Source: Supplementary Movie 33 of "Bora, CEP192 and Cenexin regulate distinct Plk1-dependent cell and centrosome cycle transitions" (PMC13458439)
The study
The authors deplete or inhibit proteins thought to activate the kinase Plk1 (Bora, Cep192, Cenexin, Aurora A) in human hTERT-RPE1 cells and ask which steps of the cell and centrosome cycles each one affects.

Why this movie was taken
It belongs to a control/siCep192 pair of live recordings of cells synchronised in G1 with the Cdk4/6 inhibitor palbociclib and followed towards S phase. From the order of the files this should be the Cep192 siRNA movie, but its own description was not available, so the treatment is not fully certain. Cells carry endogenously tagged mRuby-PCNA, a replication protein: by the paper's criteria its nuclear signal is low and diffuse in G1, punctate in S phase, and more uniform and brighter in G2. The methods also list SiR-tubulin (microtubules) and SPY505-DNA (DNA). Colours are not stated; red is probably PCNA, blue tubulin and green DNA. Single merged panel, one image every 10 min; printed clock (apparently h:min) 02:00 to 10:50, its zero not stated. Scale bar length not printed.

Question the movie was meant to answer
When, if at all, do the nuclei show the PCNA pattern of S phase during the recording?

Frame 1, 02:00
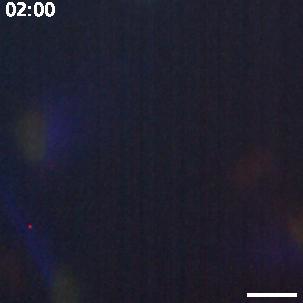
These human retinal epithelial (RPE1) cells are being followed from a synchronised G1 towards DNA replication. Palbociclib blocks Cdk4/6, which keeps Rb active and the E2F genes needed for S phase repressed; once the block is lifted, cyclin-Cdk activity can rise and origins can fire. PCNA is the sliding clamp that holds polymerases on DNA, so tagged PCNA drifts freely through a G1 nucleus and gathers into puncta where replication forks cluster. Cep192 is a centrosome scaffold that recruits Aurora A and Plk1 and supports microtubule nucleation. The experiment asks whether cells probably lacking it still enter S phase. In other work, RPE1 cells that lose centrosomes can arrest in G1 through p53, so a delay or block is conceivable.

At 02:00 the few nuclei in view look G1-like: PCNA is faint and diffuse, without resolvable foci, though the signal is so weak that fine puncta could be missed. The cells are sparse and interphase, with no condensed chromosomes or spindle visible. Tubulin lies beside one oval nucleus and fills a long process leading to another. The single bright point over that process lies outside any visible nucleus, so it is not evidence of replication.

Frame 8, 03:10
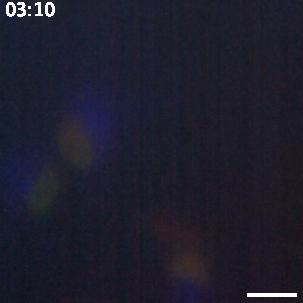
The cells stay in interphase and migrate, and none shows a convincing S-phase PCNA pattern. The lower-left cell has pulled its nucleus forward along its microtubule-filled process. Most of that advance came by about 02:40, and the tubulin is now a shorter mass ahead of the nucleus, close to its neighbour. The cell at the opposite side has also moved inward, with tubulin on its leading side, and its nucleus slides under a separate PCNA-positive, DNA-poor body from 02:30. Microtubules therefore remain polarised around these nuclei, though that says nothing certain about centrosome function or Cep192 loss.

In the upper of the two neighbouring nuclei, PCNA has risen by roughly a fifth since 02:00 while its DNA signal has not, whereas the adjacent nucleus has not changed. In other work on mRuby-PCNA RPE1 cells, PCNA stays low for 8-10 h after mitosis and then climbs about twofold, and the start of that climb marks S-phase onset even where the first small foci are hard to resolve (PMC5464964). The upper cell may therefore be at or past the G1/S boundary, although so small a rise could still reflect focus, and its shifting patches are no more than noise would give.

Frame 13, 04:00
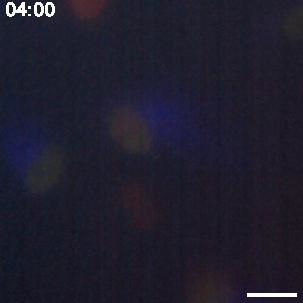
The two neighbouring cells are moving apart, and neither shows convincing S-phase PCNA foci. In the upper cell, tubulin reaches out to one side by 03:20-03:30, then the nucleus follows steadily until 04:00. This order fits microtubules and motors repositioning the nucleus toward a new front, though actomyosin could do the pulling. Its neighbour moves less, with tubulin now on its upper side. Contact may have helped redirect them, but no contact is resolved.

In the upper nucleus, PCNA now forms a broad, uneven haze rather than stable puncta, so the earlier patches gain no support as replication foci. The PCNA-rich, DNA-poor elongated body emerges from its overlap with the lower nucleus by 03:20 and moves toward the upper cell; it is a separate object, probably a flat or out-of-focus nucleus. The lower nucleus, which had been following its tubulin inward, turns by 03:20 and leaves toward the side where its tubulin now lies, so tubulin leads it in both directions. At the upper edge, a nucleus with stronger, fairly even PCNA enters by 04:00. It might be further along the cycle, but it is too cropped to stage.

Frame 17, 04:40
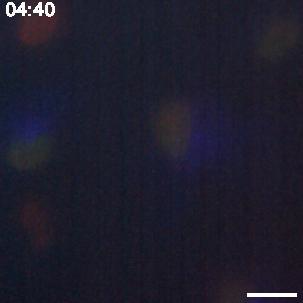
The cells keep migrating in interphase, and no nucleus has gathered PCNA into stable puncta, so S phase is still not demonstrated. In the central cell, the nucleus advances steadily behind its tubulin-rich region. Tubulin swings along the nuclear front while the nucleus turns and its leading face straightens, probably as the cell steers. In the cell to its left, tubulin concentrates in a pocket and the nucleus becomes bean-shaped around it by 04:40. This suggests a microtubule-organising centre pressing on the nuclear envelope, but neither a centrosome nor Cep192 status can be read from it.

The upper nucleus is now fully visible, with stronger, even PCNA that would fit G2. However, it and the elongated PCNA-rich body show little DNA or tubulin signal, so these cells may simply take up or retain the dyes poorly, making PCNA-to-DNA contrast an unsafe guide to stage. The elongated body no longer heads for the central cell; it moves away, with a large displacement between 04:20 and 04:30.

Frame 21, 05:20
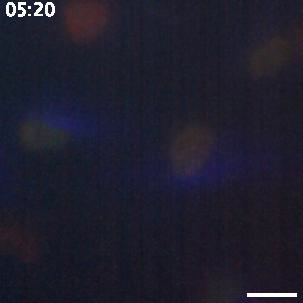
Two migrating cells are changing course, and in the left one the microtubule array turns before the nucleus. Tubulin shifts along the nuclear edge toward the central cell from 05:00. The nucleus, which had been moving straight toward its old tubulin pocket, swings the same way only by 05:10-05:20, tapering beneath the tubulin. This order suggests that the microtubule array, probably with dynein or actomyosin supplying force, helps set nuclear direction. The bean-shaped indentation has flattened by 05:00 although tubulin stays alongside, so it was a brief, reversible deformation. In the central cell, tubulin moves around toward the lower nuclear edge and spreads into a crescent, while the nucleus tilts and advances toward it.

PCNA remains diffuse in these nuclei, with no lasting puncta, so S phase is still not demonstrated. The PCNA-bright upper nucleus rounds up in outline as it migrates but stays even, which does not separate G2 from simply higher reporter expression.

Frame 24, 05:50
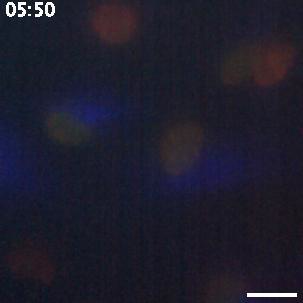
The left cell keeps migrating on its new course toward the central cell. Its nucleus advances steadily while tubulin stays along the leading flank, gathering into a compact mass by 05:50 as the nuclear taper shortens. This fits the microtubule array continuing to travel ahead of the nucleus. The central cell does the opposite: its nucleus drifts slowly toward the left cell, while its tubulin stays beneath and on the far side. The advance toward tubulin noted at 05:20 therefore did not continue, so tubulin position alone does not predict nuclear direction; actomyosin or rear retraction may dominate here.

A PCNA-bright nucleus arrives from the right at 05:30 and abuts or overlaps a dimmer one by 05:50. Side by side, they show that PCNA levels truly differ between neighbours, through cell-cycle stage or reporter expression. Uneven brightness in the newcomer could reflect overlap rather than replication foci. PCNA elsewhere remains diffuse, so S phase is still not demonstrated.

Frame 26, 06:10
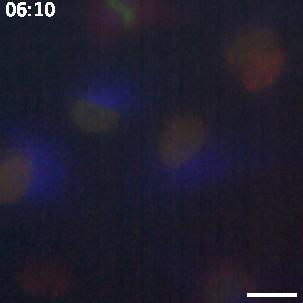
The PCNA-bright upper cell has entered mitosis. At 06:00 its nucleus is still round and evenly filled with PCNA. By 06:10 PCNA is a dim, wide haze and DNA is concentrated in a bright rod at its centre. This fits nuclear envelope breakdown, which frees PCNA into the cytoplasm, while condensed chromosomes gather into a plate seen edge-on. The plate is cropped, and no spindle poles are resolved, so it says nothing firm about bipolarity or Cep192. The bright, even PCNA noted earlier was therefore probably G2, and its weak DNA signal need not have meant poor dye uptake. This cell was already past S phase and does not show replication starting. In other work, RPE1 cells first divide about 12-15 h after palbociclib is washed out (PMC11880160), so either it escaped the G1 block or the clock starts some hours after release.

At the left edge, a cell migrates in with tubulin ahead of its nucleus. The left cell advances with its nucleus flattened against tubulin, and the PCNA-bright newcomer now overlaps its dimmer neighbour more. None of these nuclei shows S-phase puncta.

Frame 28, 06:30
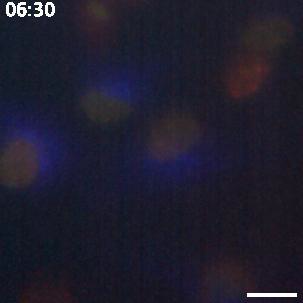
The mitotic cell at the upper edge has probably begun separating its chromosomes. The DNA rod remains bright but heavily cropped at 06:20. By 06:30 a smaller, dimmer DNA mass lies to one side of the old plate, within a narrower PCNA haze. This would fit one sister set moving poleward in anaphase after cohesin cleavage, only 20-30 min after envelope breakdown. The partner set and any cleavage furrow are not resolved, so a rotated or shifted plate remains possible.

The PCNA-bright newcomer and its dimmer neighbour slide past each other and are largely separate by 06:30. PCNA in the bright nucleus remains patchy away from the overlap, so overlap no longer explains all of its unevenness. It is the best S-phase candidate so far, but stable foci are not yet shown.

In the left-edge cell, tubulin spreads toward the upper flank by 06:20 and the nucleus moves that way, partly encircled by it. PCNA there and in both central nuclei stays diffuse.

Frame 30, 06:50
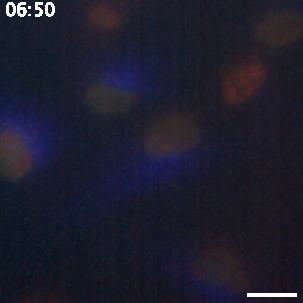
The dividing cell has reached telophase: at least one daughter is rebuilding its nucleus and importing PCNA. The small DNA mass of 06:30 becomes a compact, PCNA-rich body by 06:40 and a sharper oval by 06:50, while the cytoplasmic PCNA haze beside it fades. This strengthens the anaphase reading. The partner nucleus is not seen, so a bipolar division remains unproven.

The PCNA-bright newcomer now looks finely speckled across its whole nucleus, clear of its neighbour. Persistent texture from 06:30, clearest at 06:50, makes S phase likely, with PCNA clustered at replication sites, although individual foci cannot be followed. It arrived PCNA-bright, so its S-phase entry cannot be timed.

In the left-edge nucleus, PCNA forms patches beside tubulin at 06:40, then a broader rim around a DNA-rich core. This could be peripheral replication, but channel misalignment or focus could mimic it. The nucleus withdraws from view, away from its tubulin-rich flank. The central cell extends a microtubule-filled process toward the lower left, perhaps a new front, while its nucleus barely moves and its PCNA stays diffuse.

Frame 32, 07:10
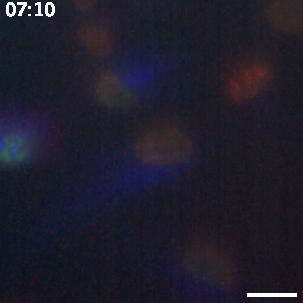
A second cell, at the left edge, enters mitosis. Its nucleus still holds PCNA at 07:00; by 07:10 PCNA has dispersed through the cytoplasm and bright, condensed DNA surrounds a compact tubulin focus, with another focus at the cropped edge. This fits envelope breakdown within 10 min and early prometaphase, with asters capturing chromosomes. Two foci would suit a forming bipolar spindle, but Cep192 status cannot be inferred. The cell was therefore probably in late G2, so the peripheral replication suggested at 06:50 is unlikely.

The PCNA-bright nucleus on the right now shows distinct, coarser puncta in place of fine speckling. This strengthens S phase and may mark progress toward late S, when large heterochromatin domains replicate, though focus could contribute.

The new daughter nucleus enlarges as it moves from the division site, and a PCNA-positive body at the upper edge could be its sister. The central nucleus now advances toward its lengthening microtubule process; its PCNA remains diffuse.

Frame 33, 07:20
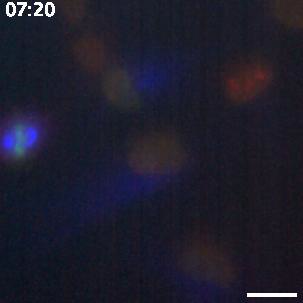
The left-edge cell has built a bipolar spindle and brought its chromosomes to a metaphase-like plate, within about 20 min of envelope breakdown. The two tubulin foci of 07:10 have become dense half-spindles on either side of a narrow DNA bar, with PCNA still dispersed around them. Kinetochore attachment, motors and microtubule growth probably drove this alignment; complete attachment cannot be judged. In other work, strong Cep192 loss impairs centrosome maturation and often bipolar assembly, so this cell probably retains enough Cep192 function, as a control or incompletely depleted cell would, or compensates through other nucleation pathways. Individual centrosomes are not resolved.

The right-hand nucleus keeps coarse PCNA puncta, now clearest along its upper flank, which supports ongoing, perhaps late, S phase. The new daughter nucleus moves up against the neighbouring interphase nucleus, which narrows as it shifts toward its tubulin. The central nucleus continues toward its process, and its PCNA remains diffuse.

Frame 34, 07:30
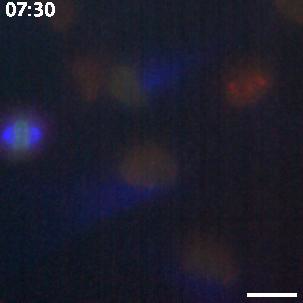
The left-edge cell has refined its metaphase spindle but shows no clear sister separation. The two half-spindles now taper toward opposite poles, slightly farther apart, and the spindle has levelled so that its axis crosses the DNA plate squarely. Balanced kinetochore pulling and motor forces probably straightened it, while cortical dynein acting on astral microtubules may have turned it. The DNA bar looks a little broader, which could be the very start of anaphase, but tilt or blur would do the same. PCNA remains dispersed around it.

The right-hand nucleus keeps a few coarse PCNA puncta, now toward both flanks, consistent with late S phase, when peripheral heterochromatin replicates. The new daughter nucleus slides down beside its interphase neighbour and tapers, while the neighbour's tubulin stretches away on the opposite side. The central nucleus advances again toward its process, whose far end has faded. Its PCNA is still diffuse, but the mean level is now about half as high again as at 02:00 while the DNA signal has stayed level. Such a selective rise suggests that this cell has passed, or is passing, from G1 into S phase with its first small foci unresolved; no replication foci have yet been seen to appear in it.

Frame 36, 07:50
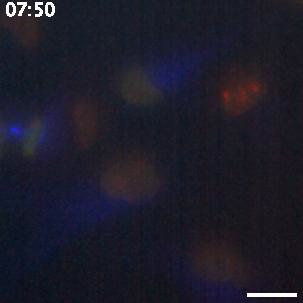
The left-edge cell has gone through anaphase and into cytokinesis. By 07:40 one sister chromosome set is a narrow tilted bar, and the tubulin behind it has become a long bundle, as when a central spindle forms after cohesin cleavage. By 07:50 that bundle has shrunk to a compact point between this set and a faint DNA edge at the border, probably the other sister. This fits furrow ingression compacting antiparallel microtubules into a midbody, though no membrane is visible. New tubulin spreads on the daughter's outer side, and its DNA broadens and dims, probably decondensing. The roughly 40 min from envelope breakdown to this stage argues against a strong spindle defect here, but cannot establish Cep192 level.

The right-hand nucleus keeps several coarse PCNA puncta along its upper flank, supporting late S phase. The earlier daughter nucleus leaves its interphase neighbour, which follows its own tubulin the other way. The central nucleus advances toward its process; a faint PCNA patch at 07:50 is too brief to call S-phase entry.

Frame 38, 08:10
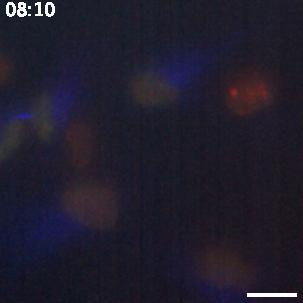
The left-edge cell is finishing division, and both sister nuclei are now in view on either side of a persistent microtubule bridge. The compact tubulin point of 07:50 stretches into a thin bar by 08:10, as expected for a midbody whose antiparallel microtubules are pulled taut while the daughters respread; abscission is not shown. Both DNA masses broaden and dim, fitting decondensation, and the inner daughter rebuilds a microtubule array on its outer side. Two separated chromosome sets confirm the bipolar division inferred earlier, but whether they are equal cannot be judged. PCNA has not become prominent in either nucleus. The probable sister of the earlier, PCNA-rich daughter drifts out past the left edge, so the first division probably also gave two nuclei.

The right-hand nucleus now has one dominant PCNA punctum and weaker ones on its opposite flank. Fewer sites would suit the end of S phase, but focus could hide others, and no even G2 pattern has formed.

The central nucleus advances quickly toward its process, and its PCNA patch fades into an even signal by 08:10. The patch was therefore not a stable replication site, although the still-raised PCNA level leaves early S phase possible.

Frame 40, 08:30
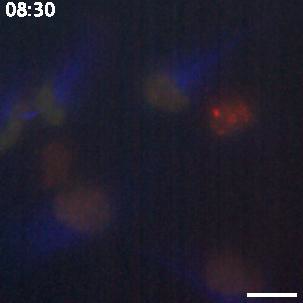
The right-hand cell is still replicating its DNA. Its nucleus keeps one dominant PCNA punctum throughout, and weaker puncta at its centre, lower edge and far flank become clearer by 08:20-08:30. This weakens the earlier suggestion that sites were running out: some were probably out of focus at 08:10. A persistent large focus still fits mid-to-late S phase, when replication machinery clusters on heterochromatin. The nucleus holds its place until 08:20, then shifts quickly toward its neighbour without losing the pattern.

In the dividing pair, the microtubule bridge persists but looks shorter and dimmer, perhaps from disassembly or tilt, so abscission remains undemonstrated. Tubulin now flanks both daughters, whose interphase arrays are probably re-forming, and the inner nucleus becomes irregular.

The earlier, PCNA-rich daughter migrates down to the central nucleus, which moves only slightly. The interphase neighbour of the S-phase cell advances toward its tubulin, with its nucleus flattened there. This neighbour began as the PCNA-poor left cell, and its PCNA has since risen to nearly twice its early level with little change in DNA signal, so it too may be moving from G1 toward or into S phase. Neither it nor the central nucleus forms PCNA puncta, so replication in them is not shown.

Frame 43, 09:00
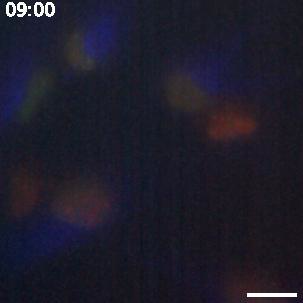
The right-hand cell is probably finishing replication and passing into G2. Its PCNA puncta are bright and numerous until 08:40, shrink to a few small points by 08:50, and by 09:00 give way to a nearly even nuclear signal. This fits the last forks terminating and PCNA being unloaded into the nucleoplasm. The nucleus also narrows and softens in outline, so focus could hide remaining sites, and overall PCNA does not clearly rise.

The dividing pair is separating. The microtubule bridge dwindles to a short remnant between the daughters by 08:50, then the inner daughter moves off quickly, leaving only faint tubulin near its trailing side at 09:00. Bridge microtubules have probably disassembled, and abscission is likely but no membrane is visible. Each daughter keeps a microtubule array on its outer flank, consistent with migrating apart.

The earlier PCNA-rich daughter leaves the central nucleus, whose PCNA looks slightly patchier at 09:00 but forms no stable puncta. S-phase entry remains unseen.

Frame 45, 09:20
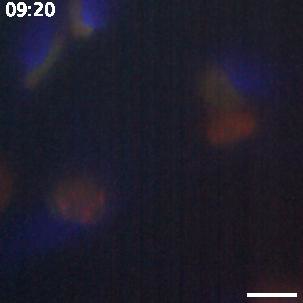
The central cell shows the first signs of resolved replication sites. The slight PCNA patchiness of 09:00 becomes fine speckles at 09:10 and clearer small puncta by 09:20, mostly along the nuclear flank beside and away from its tubulin-rich process. Three successive frames suggest that PCNA is gathering at active forks. However, the nucleus also rounds and sharpens, so better focus could reveal texture already present, and individual puncta cannot be followed. Its PCNA level is now nearly twice that at 02:00, after a climb that began hours before the speckles. This makes 09:10 more likely the time when foci become visible than the moment S phase begins.

The right-hand nucleus keeps an even PCNA signal without puncta, supporting completed S phase. It looks slightly dimmer mainly because the nucleus broadens: its total PCNA falls by only a few per cent. Its interphase neighbour advances toward its own tubulin and now abuts it.

Both recent daughters migrate toward the upper edge, each with dense tubulin beside its nucleus. The outer daughter's nucleus thins into a crescent around its tubulin, so microtubules or the cytoplasm around them probably deform it as it moves. No taut bridge joins them, consistent with separation.

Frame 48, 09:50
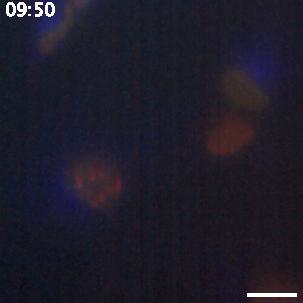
The central cell is now convincingly replicating its DNA. The fine PCNA speckles of 09:20 persist through every frame and strengthen into distinct puncta by 09:50, many around the nuclear margin. Their persistence as the nucleus moves makes brief noise unlikely and supports PCNA clamps clustering at active forks. When S phase began is less certain: in other work, early S gives many fine foci, and coarse peripheral ones appear hours later. Replication may therefore have started before 09:10, hidden by poor focus or weak signal.

This cell also reverses course. Its long microtubule-filled process shortens into a compact mass beside the nucleus, which moves away from it, mostly after 09:30; the process probably retracted.

The right-hand nucleus stays smooth and evenly filled with PCNA, supporting G2, though still without clear brightening. Its interphase neighbour pulls away behind its tubulin, opening a gap. The two recent daughters keep leaving over the upper edge, the outer one's nucleus still thin and trailing its microtubules.

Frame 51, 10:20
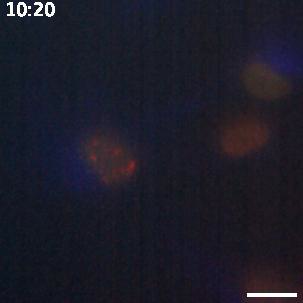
The central cell continues to replicate its DNA, and its PCNA is now concentrated at fewer, coarser sites. A cluster on the nuclear margin opposite the tubulin mass is present at every time point and grows into the dominant focus by 10:20, while other puncta persist near the tubulin side and in the interior. This fits forks grouped on large, late-replicating domains, often peripheral heterochromatin, so the cell may be in mid-to-late S phase, though sharper focus could exaggerate the change. In other work S phase lasts many hours, so a coarse pattern about 70 min after speckles appeared makes the 09:10 frame more likely the point of detection than a true G1-to-S transition.

The nucleus keeps moving away from its microtubule mass, again showing that tubulin need not lead. The right-hand nucleus stays evenly PCNA-filled, compatible with G2 but without brightening; its neighbour migrates farther off behind its tubulin. The remaining daughter leaves view by 10:10.

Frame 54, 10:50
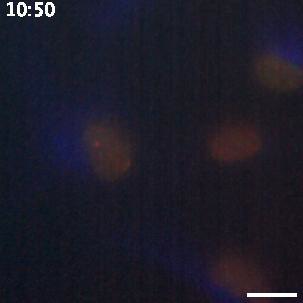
The central cell is probably completing S phase. Its coarse PCNA puncta persist through 10:30, weaken by 10:40 and are almost gone at 10:50, leaving one small focus near the tubulin side and a faint trace where the dominant marginal cluster had been. This fits the last heterochromatic forks terminating and PCNA being unloaded. The surviving sharp punctum argues against simple defocus, but a focal shift could still exaggerate the loss, and PCNA has not brightened as expected in G2.

Only about 100 min separate the first speckles from this near-even state, whereas S phase lasts several hours (7.2 h on average in HeLa cells, PMC3447815). Replication therefore probably began well before 09:10. The PCNA level agrees: it has about doubled since 02:00, as mRuby-PCNA does across S phase in other RPE1 recordings (PMC5464964), while mean DNA signal, which is not calibrated, barely changed. The earlier G1-like reading of this diffuse nucleus was unsafe. The movie shows two nuclei with S-phase PCNA, this one and the right-hand one, but no securely timed G1-to-S entry.

The right-hand nucleus drifts toward the central cell with even PCNA, compatible with G2. A lower cell migrates in beside a long microtubule array, its PCNA diffuse.

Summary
These RPE1 cells migrate and cycle while PCNA reports replication: it is diffuse when unloaded and punctate when clamps cluster at forks. Until about 06:00 the visible nuclei were interphase with diffuse PCNA, while microtubule arrays shifted around them and sometimes turned before the nucleus did. An upper cell with bright, even PCNA, probably G2, entered mitosis by 06:10 and had a PCNA-importing daughter nucleus by 06:50. A left-edge cell broke down its envelope by 07:10, held a bipolar metaphase spindle at 07:20-07:30, separated its chromosomes by 07:40 and kept a shrinking microtubule bridge until about 08:50. The right-hand nucleus was speckled from 06:30-06:50, coarsely punctate from 07:10 and nearly even by 09:00, consistent with finishing S phase. The central nucleus showed speckles at 09:10, distinct puncta by 09:50, coarser sites at 10:20 and one small focus at 10:50. Its mean PCNA level had already risen by about half at 07:30 and had doubled by 09:20, with a steady DNA signal. The cells were therefore at different cycle stages, and Cep192 status remains unproven.

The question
The movie answers this partly. Two nuclei show S-phase PCNA. The right-hand one probably does so from 06:30-06:50, convincingly from 07:10 to 08:40, and is even by 09:00. The central one does so from about 09:10, convincingly from 09:50 to 10:30, and is nearly even at 10:50. Neither gives a timed S-phase onset: the first arrived PCNA-bright, and the second went from first speckles to almost none in 100 min, too short for a whole S phase. In mRuby-PCNA RPE1 cells a rising PCNA level marks S-phase onset when early foci are unresolved (PMC5464964). By that guide the central cell probably began replicating hours before 09:10. The left cell, which later becomes the right-hand cell's neighbour, also about doubled its PCNA, without stable puncta, so its S phase is only possible. In Movie 32, possibly the paired control, one nucleus becomes punctate from about 05:20 after a similar rise, while another is already punctate at about 03:00. Single cells at mixed stages and unconfirmed treatments cannot show a Cep192 effect.

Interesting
1. Two cells divide among cells meant to start from G1. RPE1 cells elsewhere reach mitosis about 12-15 h after palbociclib washout (PMC11880160), so these either escaped the block or the clock starts well after release; I am confident of the mitoses but not the cause. Fix cells at release and measure phospho-Rb and EdU, and image continuously from washout.

2. The left-edge cell aligns and separates its chromosomes on a bipolar spindle within about 30-40 min of envelope breakdown. If siRNA-treated, it retained enough Cep192 or used another nucleation pathway. Bipolarity is secure; the explanation is a guess. Stain Cep192 and pericentrin in the same filmed cell.

3. PCNA level may reveal S-phase entry before foci do. The rise in two tracked nuclei is clear, but its meaning is inferred and merged compressed images are poor for quantification. Measure raw mRuby-PCNA with a Cdk2 or cyclin A2 reporter at higher magnification, in control and siCep192 cells.

